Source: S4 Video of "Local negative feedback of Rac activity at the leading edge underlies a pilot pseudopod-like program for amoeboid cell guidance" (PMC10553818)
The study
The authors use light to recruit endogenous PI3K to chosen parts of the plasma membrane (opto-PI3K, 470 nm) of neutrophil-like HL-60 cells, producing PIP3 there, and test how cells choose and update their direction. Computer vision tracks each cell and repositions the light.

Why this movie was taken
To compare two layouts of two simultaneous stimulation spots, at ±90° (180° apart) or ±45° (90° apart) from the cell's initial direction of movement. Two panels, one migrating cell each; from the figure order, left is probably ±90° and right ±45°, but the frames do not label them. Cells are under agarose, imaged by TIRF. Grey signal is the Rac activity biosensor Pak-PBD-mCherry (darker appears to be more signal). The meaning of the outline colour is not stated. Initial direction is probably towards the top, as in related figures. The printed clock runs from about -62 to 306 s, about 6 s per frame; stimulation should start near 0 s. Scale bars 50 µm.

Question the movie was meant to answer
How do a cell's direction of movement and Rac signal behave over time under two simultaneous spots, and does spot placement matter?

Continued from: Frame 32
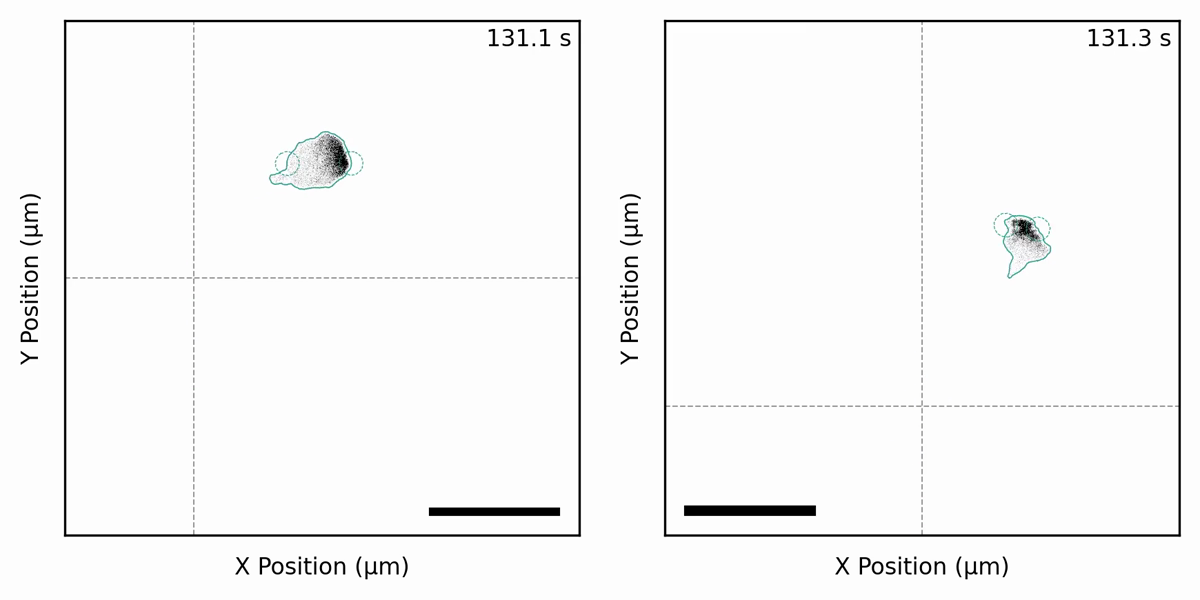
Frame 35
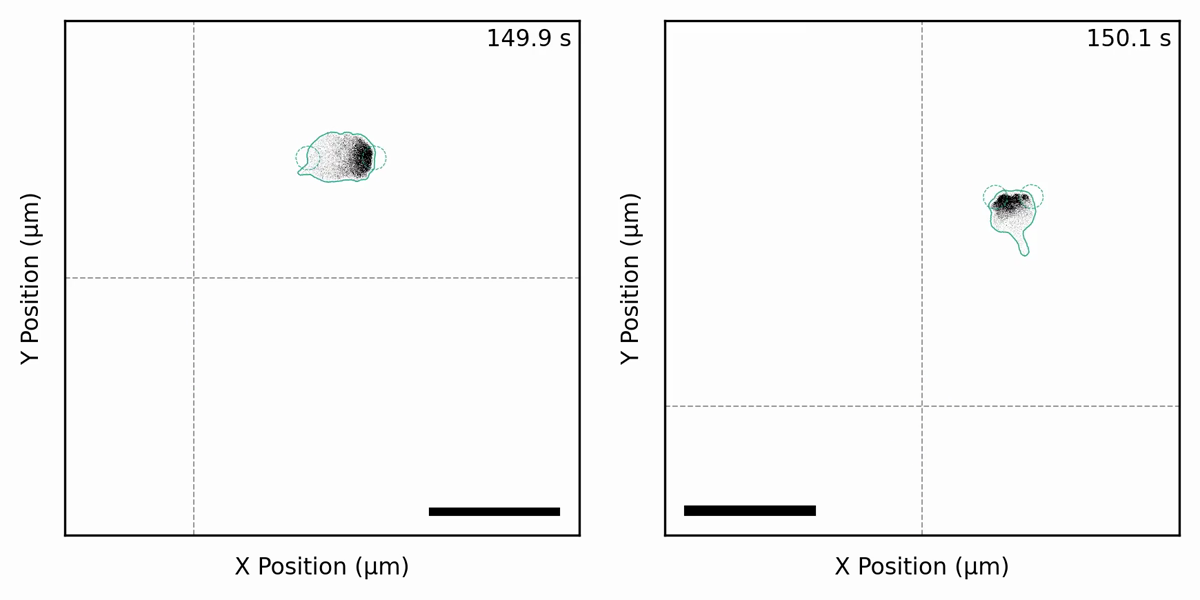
The left cell has nearly completed its right-angle turn, while the right cell's front crosses the midline to its previously losing spot.

In the left cell, Pak-PBD stays in one band at the leading edge centred on the right-hand spot. The front moves about 9–10 µm sideways and the tail about 11 µm, with only about 2 µm gained along the original heading. The compromise seen earlier was therefore probably lingering persistence of the old front. The spot near the tail still evokes no Rac rise.

The right cell withdraws its Rac-poor outer corner by 137.6 s as Rac spreads across the gap between spots. By 143.9 s the whole front weakens and breaks into patches, some reaching a small point on the left flank, while signal in the rear body does not change. By 150.1 s the point is absorbed and Rac is strong again, now clearly denser at the left spot than at the right. The cell advances about 11 µm, roughly 20° left of its original heading, and its tail swings to the right. Nearby PIP3 sources may let one front slide between them, although spontaneous wandering is not excluded.

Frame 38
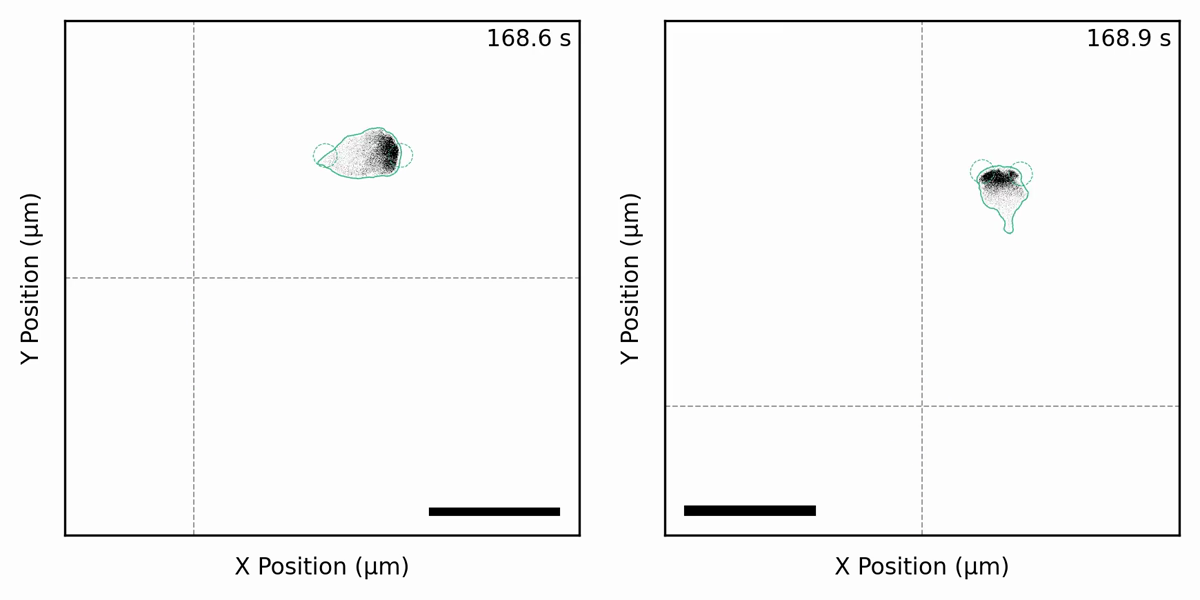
The left cell now simply runs along its new axis, while the right cell keeps one front that leans toward the left spot and then broadens back across both.

In the left cell, front and tail advance about 8–9 and 7 µm sideways, with only about 1 µm along the original heading. Pak-PBD shifts briefly toward one shoulder of the leading edge at 156.1 s, then spreads into a band beside the spot. The rear draws in to a narrow, Rac-poor cone, probably by myosin contraction. The losing spot sits over this tail and still evokes no Rac rise.

The right cell moves about 10 µm, now roughly 25° left of its original heading. Rac consolidates into a band by 156.4 s, is densest beside the left spot by 162.6 s, then extends toward the right spot by 168.9 s, leaving a Rac-poor bulge on the right flank. The tail swings left to follow. This supports two nearby PIP3 sources sharing one front rather than a clean switch, though spontaneous wandering could also produce it.

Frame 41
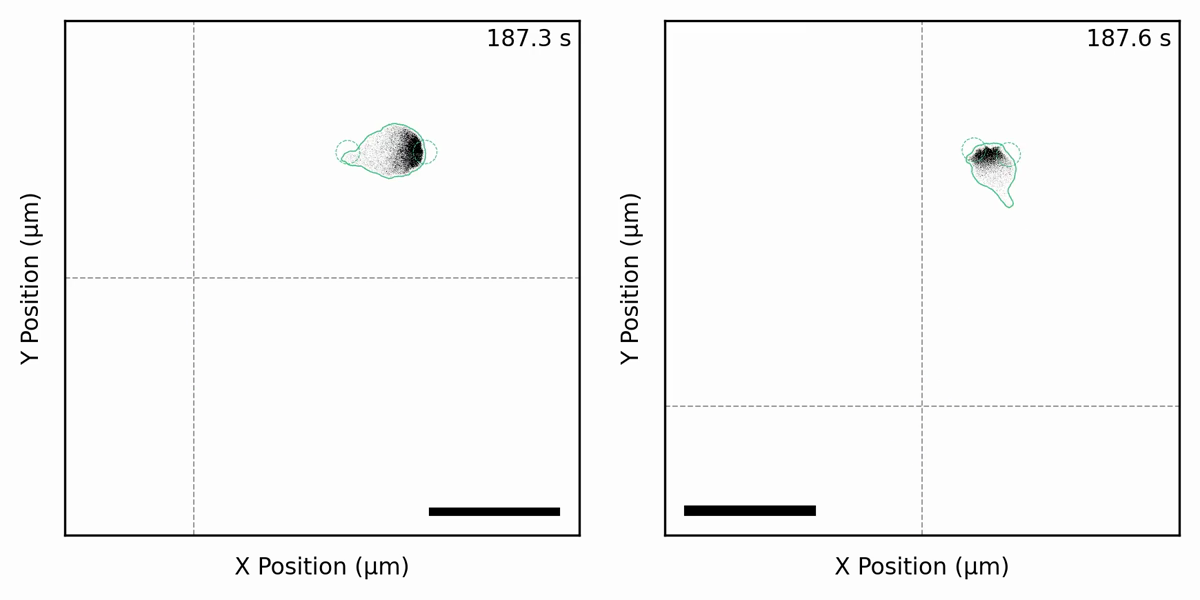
The left cell keeps reinforcing its chosen front, while the right cell still runs on one front that favours its left spot. In the left cell, front and tail each advance about 9–10 µm toward the right-hand spot, with hardly any gain along the original heading. Pak-PBD broadens into a crescent across the leading edge, centred on that spot, as the body rounds behind it and the rear pinches into a narrow, Rac-poor knob, probably by myosin contraction. The losing spot follows this knob without evoking a Rac rise, so three minutes of light there have not overturned the choice.

The right cell absorbs its Rac-poor flank bulge by 175.1 s as Rac spreads almost evenly between the spots. Rac then leans toward the left spot by 181.3 s, and by 187.6 s it has broadened into patches that reach the gap but remain denser on the left. The front moves about 8 µm forward and 4 µm left, while the tail is drawn up about 10 µm and now trails to the right, so the whole axis tilts left. Rac has now stayed mostly on the left since about 150 s, yet the heading is only about 20° left, about halfway to that spot's direction. This favours a shared but unequal front, though one cell cannot exclude spontaneous wandering.

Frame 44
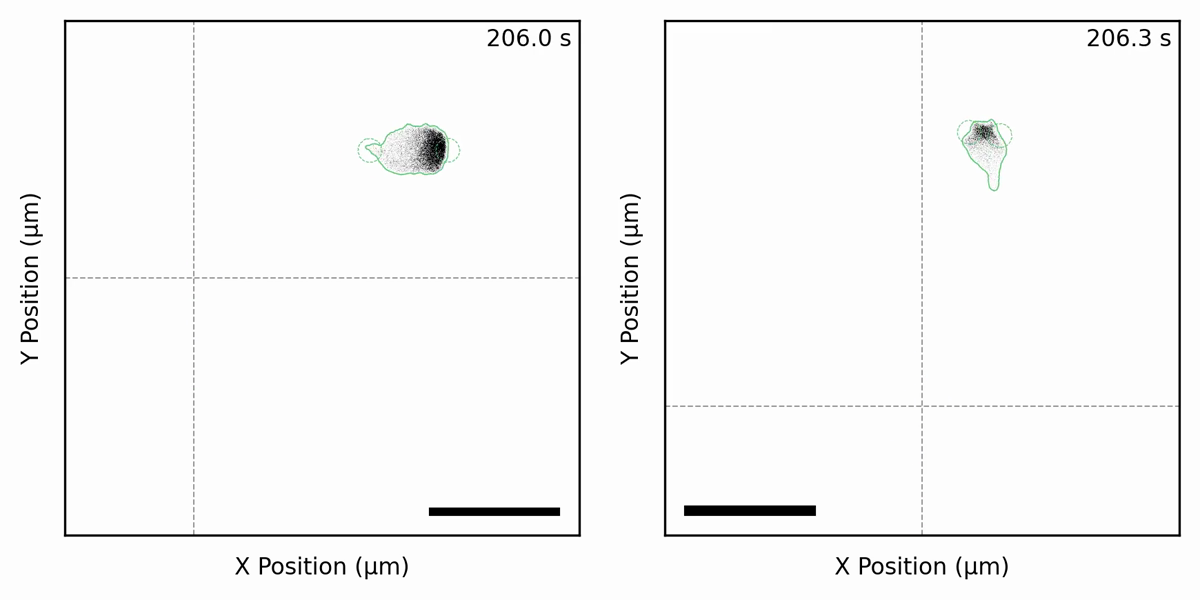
The left cell holds its completed choice, while the right cell's shared front narrows and weakens between its two spots. In the left cell, front and tail each advance about 9 µm toward the right-hand spot, so protrusion and rear retraction remain matched. Its Pak-PBD crescent flattens into a dense band across a blunt leading edge, and the losing spot still sits on a thin, Rac-poor tail without evoking a Rac rise.

The right cell moves roughly 20° left of its original heading. Rac gathers into a compact zone between the spots by 200.1 s, then becomes smaller and clearly fainter by 206.3 s, as a narrow, pale, lobed edge pushes ahead of it. Rac activity may really be dipping as the front reorganises, although a front lifting off the substrate would also dim in TIRF. Neither spot captures the remaining signal, so sharing still fits. The front advances about 9 µm and the tail only about 6 µm, swinging left to trail almost straight behind.

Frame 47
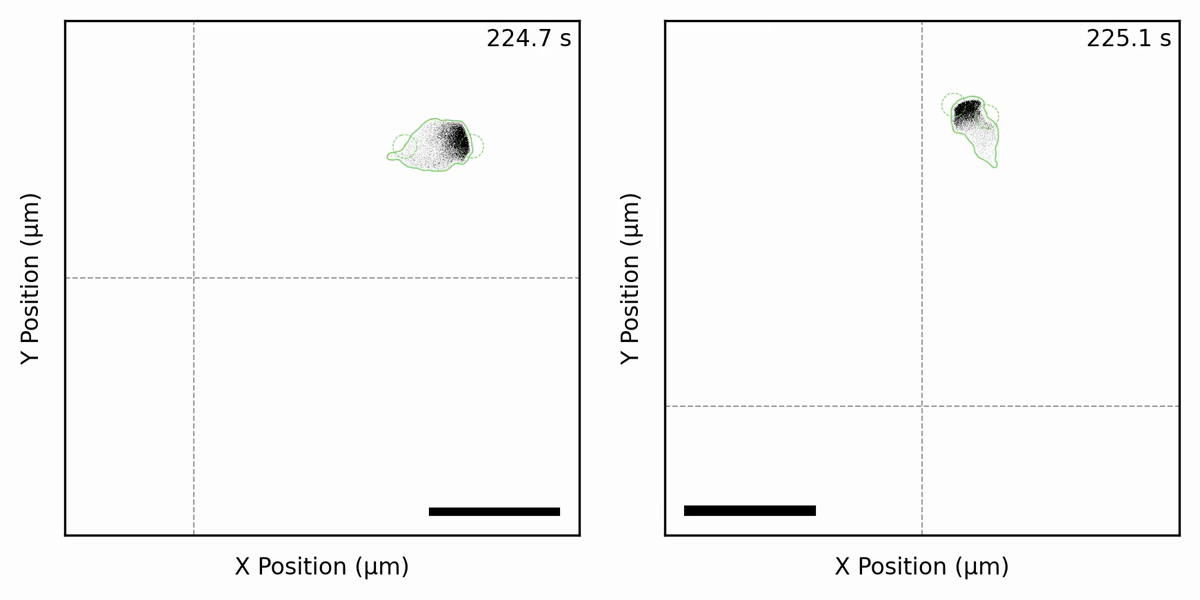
The right cell now rebuilds its weakened front, first broadly and then beside the left spot it had already favoured before, while the left cell keeps its choice. In the right cell, the Rac dip was short-lived: by 212.6 s Pak-PBD is spread in patches over the whole front, toward both spots. It then gathers in a narrow lobe beside the left spot by 218.9 s, with a diffuse tract behind, and in a compact, dense dome by 225.1 s, leaving the membrane near the right spot Rac-poor. The Rac zone moves about 8 µm forward and 7 µm left, close to that spot's 45° direction, while the cell body follows at only about 25° and the tail is drawn up about 9 µm. A weak front may have let PIP3 on one side restart the Rac–actin loop there. This favours a return to one spot over stable averaging, though spontaneous reorganisation could have started it.

The left cell's front and tail still advance about 8–9 µm. Its tail bends aside, so the losing spot now covers the rear flank instead of the tip, yet still evokes no Rac rise.

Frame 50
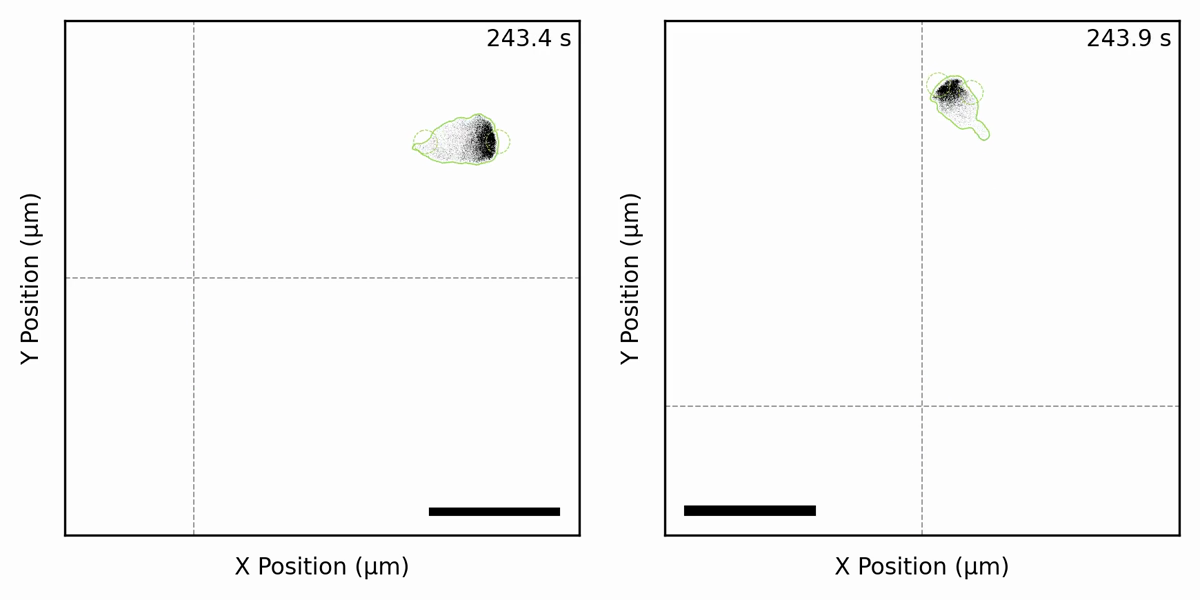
The right cell holds the front it rebuilt beside the left spot and now travels close to that spot's direction. Pak-PBD forms a compact zone behind a rounded front, beside the left spot, by 231.4 s and stays dense there at 237.7 s. By 243.9 s it is patchier and one edge extends toward the midline, but the left spot remains far richer in Rac than the right one, and a small Rac-poor point juts from the left flank. The cell moves about 9 µm forward and 7 µm left, nearly 40° off its original heading. Its tail is drawn up about 10 µm into a thin stalk, probably by myosin. PIP3 at that spot is probably sustaining the front, so the two-spot layout does allow one spot to dominate for about 20 s, though persistence of the newly built front would look the same.

The left cell's front and tail each advance about 10 µm toward the right-hand spot. Its Pak-PBD spreads into a broader band across the leading edge, and the losing spot, back over the narrow tail, still evokes no Rac rise.

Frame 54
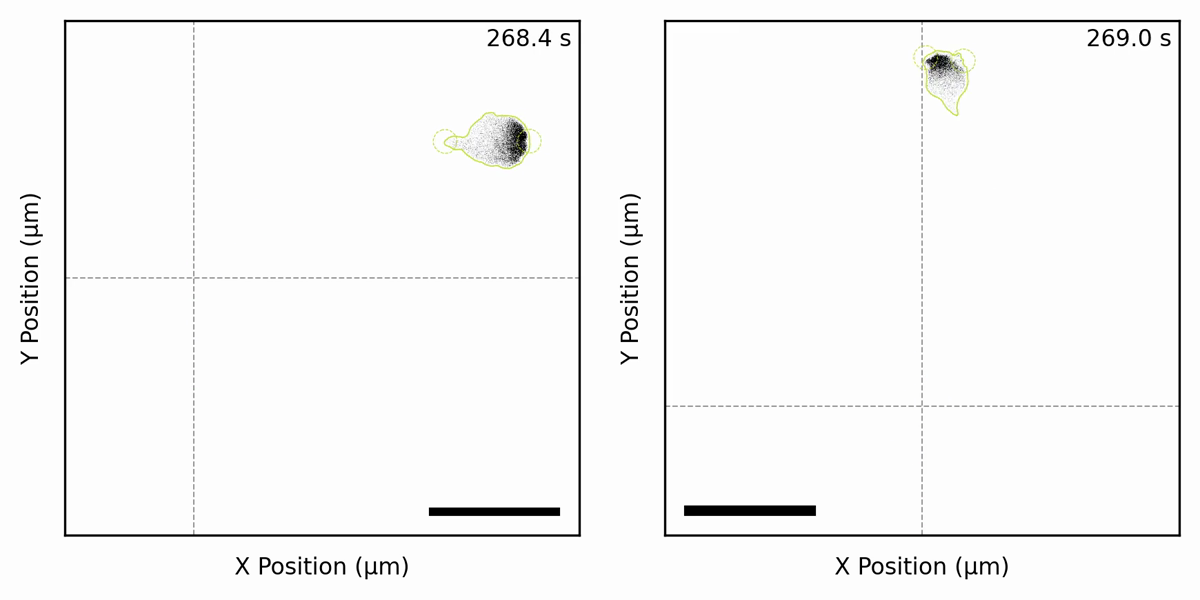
The right cell keeps sharing one front between its two spots: Rac activity broadens across the gap, then gathers again toward the left spot. Pak-PBD fills a rounded dome by 256.4 s and flattens into a band across the front by 262.7 s. By 269.0 s it is densest beside the left spot, with the right shoulder Rac-poor. This weakens the idea of a lasting switch to the left spot's 45° direction, because the front advances about 10 µm but only about 4–5 µm left, a heading nearer 25°. The tail swings about 11 µm left as its stalk shortens, probably through myosin contraction, so the rear realigns. Spontaneous front wandering could still contribute.

The left cell's front and tail each advance about 12 µm toward the right-hand spot, at an unchanged speed. Its Rac crescent stays centred there, while the rear narrows to a small knob under the losing spot, which still evokes no Rac rise.

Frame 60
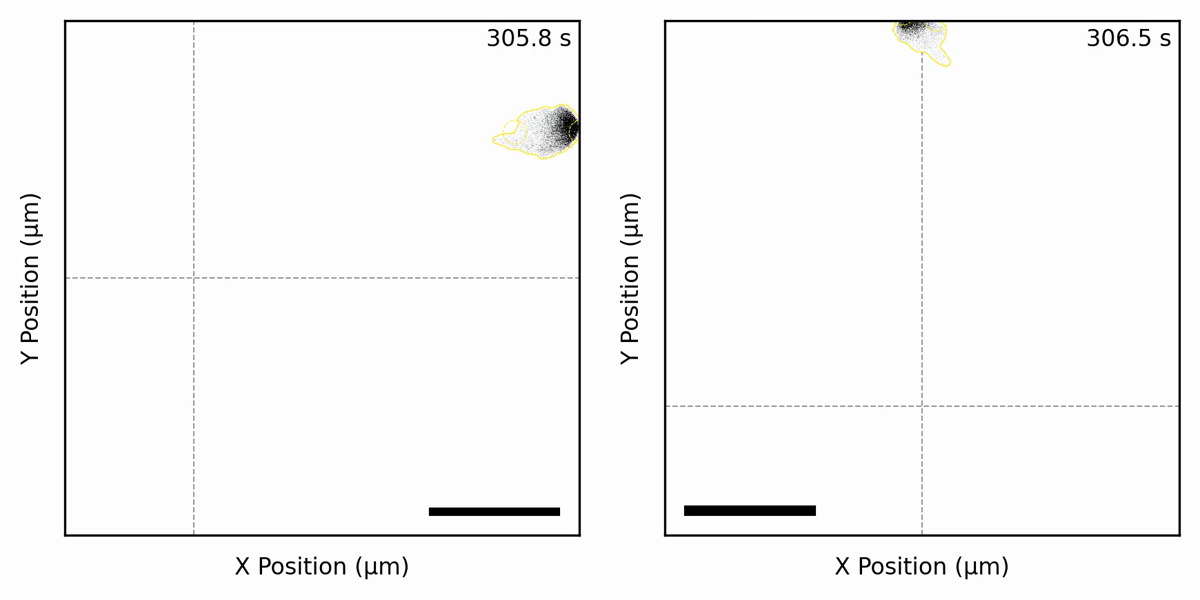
The left cell ends the movie with its choice intact, while the right cell's single front still leans toward the left spot without settling on its 45° direction. In the left cell, front and tail advance about 18–19 µm in 37 s. Its Pak-PBD stays dense beside the right-hand spot, although the front drifts about 5 µm back toward the original heading and reaches the field edge at the end. From about 293 s the losing spot lies beside the tapered tail, still with no Rac rise after five minutes.

In the right cell, the front weakens at 275 s into diffuse, left-sided patches behind a pale, lobed edge, then Rac compacts again on the left side by 281–288 s. The cell heads roughly 30° left and its tail trails to the right, but its leading edge leaves the field from about 294 s, so the final Rac pattern is incomplete.

Opposed spots thus ended in one stable winner, and closer spots in one steerable, shared front. Distance probably governs whether both PIP3 inputs can reach the same Rac–actin loop, but one cell per layout cannot establish this.

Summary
In these neutrophil-like cells, PIP3 at the front promotes Rac activity, which drives actin protrusion; myosin probably retracts the rear, and fronts compete until one usually wins. Before light, the left cell moved upward at about 26 µm/min and the right cell at about 24, rising to about 40 µm/min. Split fronts and side protrusions merged or failed within tens of seconds, and by 0 s both Rac zones already leaned right.

After onset at 0 s, neither cell sustained two fronts. Each carried its existing Rac zone further toward the right-flank spot within about 12–19 s.

The left cell moved diagonally at first, turned its whole axis from about 94 s and ran nearly perpendicular to its old heading from about 150 s. The losing spot, by then over the rear, evoked no visible Rac rise through 306 s.

The right cell travelled at roughly 35–50° to the right from about 20 to 94 s, then bent back. From about 137 s it headed left, mostly by 20–25° and by nearly 40° around 240 s. Its front weakened at 206 s and rebuilt beside the left spot by 225 s. Its net path over the whole lit period lay almost exactly along its initial direction.

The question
Partly answered. With opposed spots, the left cell chose one side and kept it: Rac reached the right-hand spot by 37.4 s, and the front stayed there at 112.4, 206.0 and 305.8 s. With closer spots, the right cell kept one front but changed its bias: right at 37.5 s, spread across the gap at 112.6 s, left from about 150 s, central at about 200 s, left again from 225 to 244 s, across the gap at 256 s and left by 281 s.

Placement therefore appears to matter, giving a stable winner versus repeated updating. However, this is one cell per layout, panel identities are inferred, both cells were already biased to the right, and there is no unlit cell in this movie. In the paper's S2 Video, a cell without any spot wandered up to about 50° from its first heading over the same period, so the right cell's swings alone do not prove steering; the left cell's sustained right-angle turn exceeds that range. The movie cannot separate a shared front, true alternation and spontaneous wandering.

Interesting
1. In the right cell, Rac repeatedly leaves a spot that is still lit: the right one after 94 s, and the left one between about 181 and 206 s and after 256 s. Delayed local inhibition of Rac could push the front onward, allowing it to sample both inputs. In the paper's S5 Video, an actin-blocked cell's Rac peaks and then falls under continuous local light, and the pre-lit side responds less to later global light; a Rac-induced inhibitor has also been modelled from such data (PMC12874148). The movement is clear; its cause here is a guess. Test: analyse Rac timing in many cells with one, two or no spots.

2. The left cell's rear shows no Rac rise under the losing spot. Contractility or distance from the front may uncouple PIP3 from Rac; in other work, retracting HL-60 edges resisted receptor input, partly through ROCK (PMC10150694). Yet in S2 Video, a cell with only a rear spot had turned to face it by about 280 s, so competition from the lit front may matter too. I am fairly sure of the absence, but PIP3 is unmeasured and the spot often only partly overlaps the cell. Test: image a PIP3 reporter there, with and without a front spot and ROCK inhibition.

3. The right cell's front Rac dips briefly at about 125, 144, 206 and 275 s, often behind a pale, lobed edge; after the dips at 144 and 206 s Rac re-forms beside the left spot. At 206 s the front loses about 30% of its signal while the rear barely changes, so general defocus is unlikely. A weak front may be easier to redirect. Confidence is low: similar dips occur before light, and lift-off of the edge would also dim TIRF. Test: use a membrane reference and trigger light during dips or peaks.

